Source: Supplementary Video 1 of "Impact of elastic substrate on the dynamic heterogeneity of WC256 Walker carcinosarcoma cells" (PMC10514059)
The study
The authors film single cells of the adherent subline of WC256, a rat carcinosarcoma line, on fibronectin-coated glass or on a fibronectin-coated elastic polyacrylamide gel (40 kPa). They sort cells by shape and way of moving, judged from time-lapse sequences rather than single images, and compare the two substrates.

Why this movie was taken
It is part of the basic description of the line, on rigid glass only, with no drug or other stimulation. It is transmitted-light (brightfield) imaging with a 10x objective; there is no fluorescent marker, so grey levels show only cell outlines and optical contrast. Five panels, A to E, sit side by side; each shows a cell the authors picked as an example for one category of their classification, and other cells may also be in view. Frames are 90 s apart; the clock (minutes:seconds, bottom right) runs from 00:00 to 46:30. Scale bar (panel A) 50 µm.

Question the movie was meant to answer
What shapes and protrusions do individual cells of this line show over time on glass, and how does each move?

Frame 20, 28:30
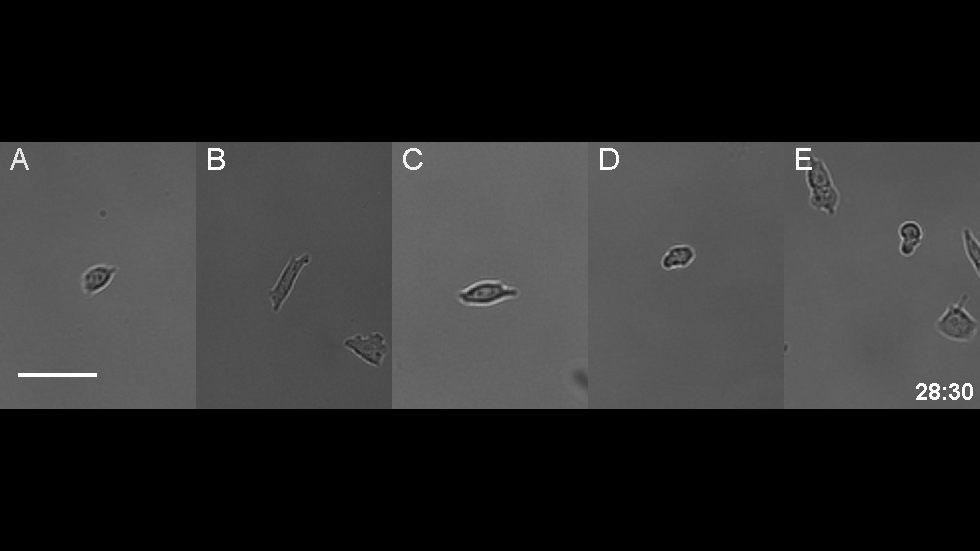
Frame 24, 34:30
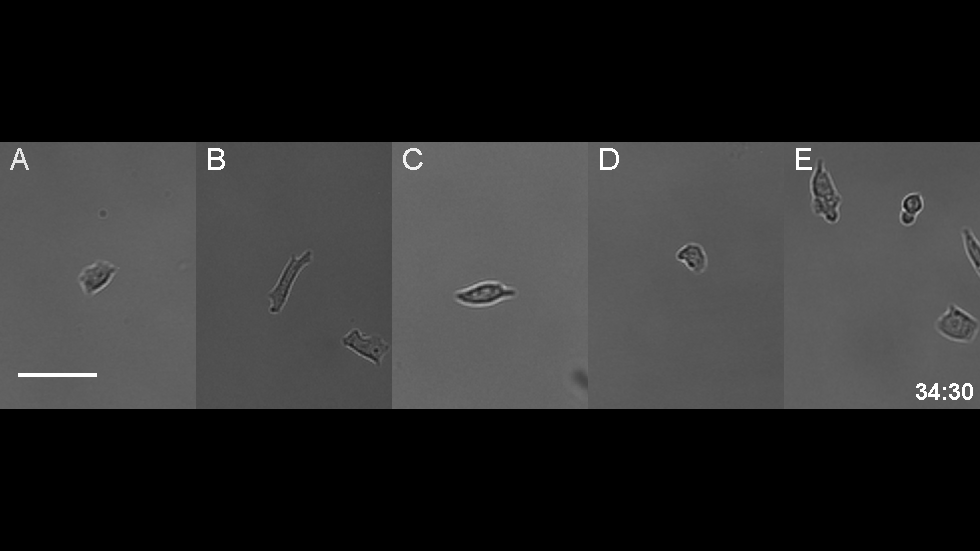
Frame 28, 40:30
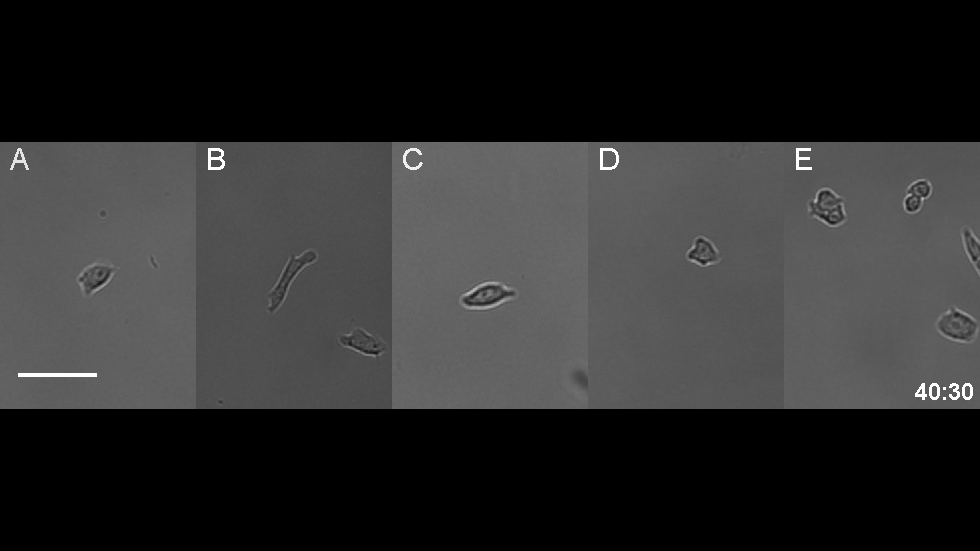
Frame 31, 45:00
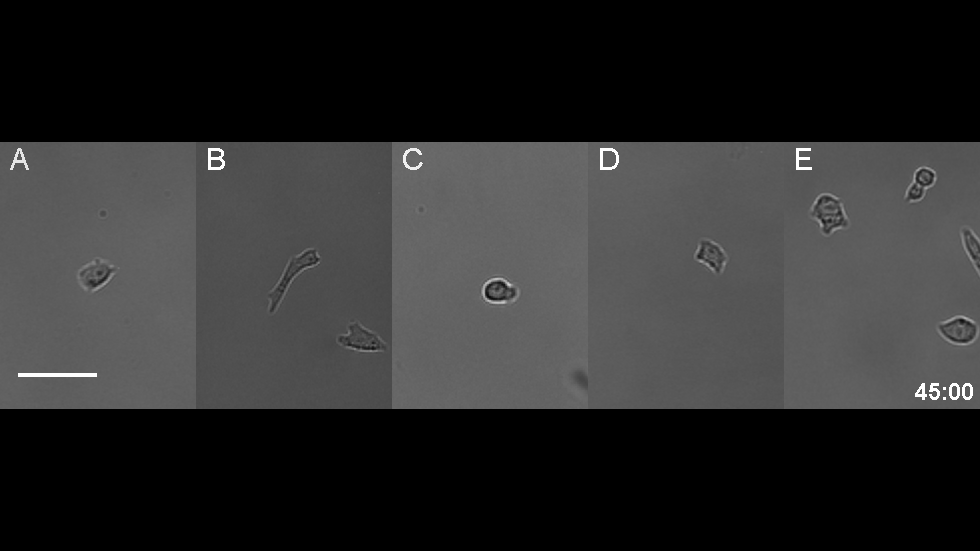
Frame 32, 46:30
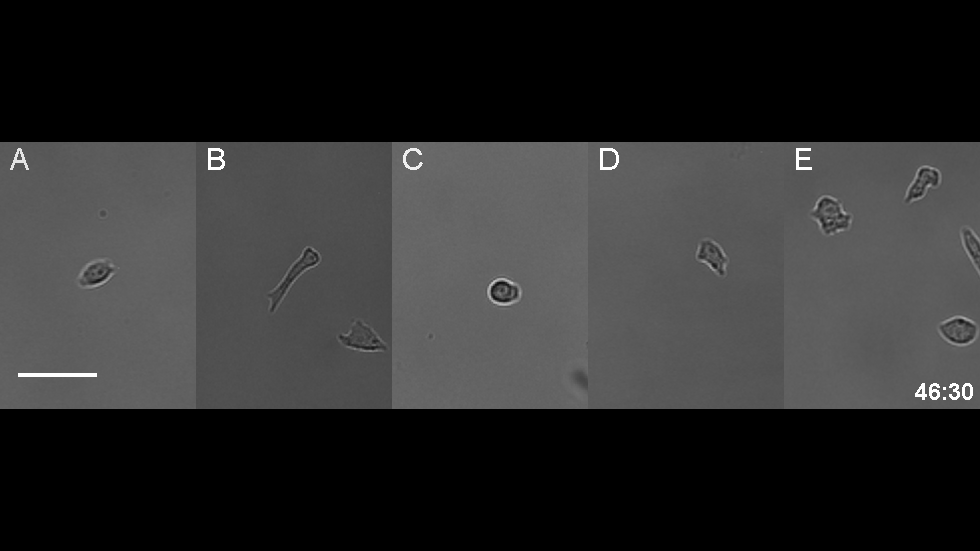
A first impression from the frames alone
The spindle loses ground stepwise at one end, turns slightly about the other, then collapses within one interval. Seen: the slender tip stays at nearly the same place. The blunter end pulls in and partly recovers (27:00, 36:00) and comes to lie slightly to one side, so by eye the long axis has turned roughly 10 degrees about the holding tip. The rim also looks brighter before the end. Between 43:30 and 45:00 the blunter end thins to a point and is withdrawn by about 13 µm. The cell becomes nearly round beside the retained end, where a small lobe merges into it by 46:30. Established: adhesions under rising load can fail abruptly, and losing part of the adhesion can start actomyosin-driven rounding. Inference: one adhesion weakens and slips for about 15 min before it fails. The slips and turning would then be warning signs of a switch from a two-ended to a rounded form. Mitotic rounding is not excluded.

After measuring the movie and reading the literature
Two-ended cancer cell lets go and rounds
One spindle-shaped rat cancer cell gave up about 4-5 micrometres at one end over some 20 minutes while the other end stayed put, then pulled that end in by about 14 micrometres within 90 seconds and became nearly round; the few comparison cells give no support for the idea that slow slipping forecasts rounding.

What cannot be tested comes first: there is one such cell, no marker for adhesions, myosin or chromatin, and only two frames after the event.

The cell in panel C does hold on by one end and lose ground at the other. For its first 16 frames both tips stay put, with a scatter of about 0.7 µm. From 24:00 the left end moves in, reaches 3.6 µm by 27:00, recovers about half by 34:30, steps in again at 36:00 and stays 4-5 µm short. The axis turns by about 7-9 degrees. Between 43:30 and 45:00 the left outline moves a further 13-14 µm, projected area falls from 502 to 364 µm2, and the cell becomes nearly round with a small lobe at the retained side. Image drift is negligible. One part of the description fails: the rim does not brighten beforehand, although the same measurement detects brightening in a cell that later divides in Video S2.

Is this division? Two cells in Videos S2 and S3 round within minutes and then divide, so speed is not decisive. The S2 cell brightens beforehand, becomes a smooth disc without an abrupt loss of area, and loses its nucleolus-like dot; panel C differs in each respect. That is one measured comparison, so division is less likely but not excluded.

The better match is one cell in Video S3. It thins at one tip, withdraws it by about 36 µm in one interval, and the caption changes from polygonal to amoeboid. The paper's Methods also say that polygonal/bigonal cells have limited moments when they tear off from one adhesion site. The panel C event is therefore most likely such a release, leading into the bigonal-to-amoeboid transition the paper names and counts. Adhesion weakening and actomyosin-driven rounding are inferred; rounding after partial detachment is established for enzyme-treated cells.

Do slips warn of the switch? Of three measured releases, two followed inward creep (panel C and the S2 tail) and one, in S3, did not over the last several frames that can be trusted. Of the two with creep, only panel C rounded; the S2 cell stayed spread. Panel B turned about 7 degrees without collapse, though it showed no sustained creep. Creep may therefore sometimes precede release, but these counts do not support it as a predictor of rounding.

What remains new is the detailed time course in one cell. All six figures, the legends and both other videos were examined, and none describes it.

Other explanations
1. Mitotic rounding, about 20%. For: 2 of 2 cells seen dividing here also rounded within minutes (S2 frames 21-23, two cells by frame 40; S3 frames 86-90, two cells by frame 110), the S2 cell also lost its points first, and Methods say division usually begins with rounding. Against: the S2 cell had a brighter rim beforehand, became a smooth disc with area 485 to 467 µm2 over frames 21-24 (here 502 to 364 in one interval), and lost its nucleolus-like dot. This is one measured mitotic comparison, partly cut by the panel edge, and the movie ends 90 s after release: not excluded.
2. Detachment or early death, about 7%. Against: no fragmentation and only a small shift. Two frames cannot exclude it.
3. Ordinary tail retraction of a migrating cell, about 3%. Against: no leading edge is seen and the body rounds, unlike the S2 tail release.
4. Artefact (drift, focus, splice), under 1%.

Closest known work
Nearest: PMC10514059 (opened): same line, same class of spontaneous transition, and tearing off from one adhesion site stated as a trait. Left as new: the timing in one cell (4-5 µm stepwise loss and about 8 degrees of turning over 20 min before release).
PMC10165398 (opened, passages): partial loss of adhesion triggers actomyosin-dependent rounding of interphase cells; adhesions slip in Accutase-treated cells while retraction-fibre tips stay in place in mitosis. Same: rounding after partial release. Differs: enzyme-forced, molecular markers, no spontaneous switch.
PMC4749172 (opened, passages): WC256 blebbing and lamellipodial sublines; no end-release event in the passages read.
PMC4807848 (not opened, abstract opening only): rapid rounding stores excess surface in bleb-like protrusions; possibly relevant to the small lobe.
PMC9106588 (not opened, abstract opening only): focal adhesion disassembly at mitotic entry, the mitotic rival.

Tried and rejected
Rim brightening as a precursor: rejected, with a positive control. Drift and repeats: excluded. Speed alone as a test against mitosis: rejected, since dividing cells here also round in minutes. My earlier statement that panel B shows slips without collapse: withdrawn, because a smoothed tip track finds no sustained inward creep there; only the turning stands. S3 tip before release: whole-mask track invalid at frames 125-133 (merged with a neighbour); a narrow-box row-based track drifted about 4 µm in y over frames 128-138, while projection along the cell axis is flat in frames 131-137 but noisy in 126-130 and threshold-dependent at 138. The long-lived spindle at the right edge of S3 could not be tracked automatically; by eye it shortens and re-elongates without rounding in the frames shown. Searches found no report of end slips predicting rounding; this was a limited search.

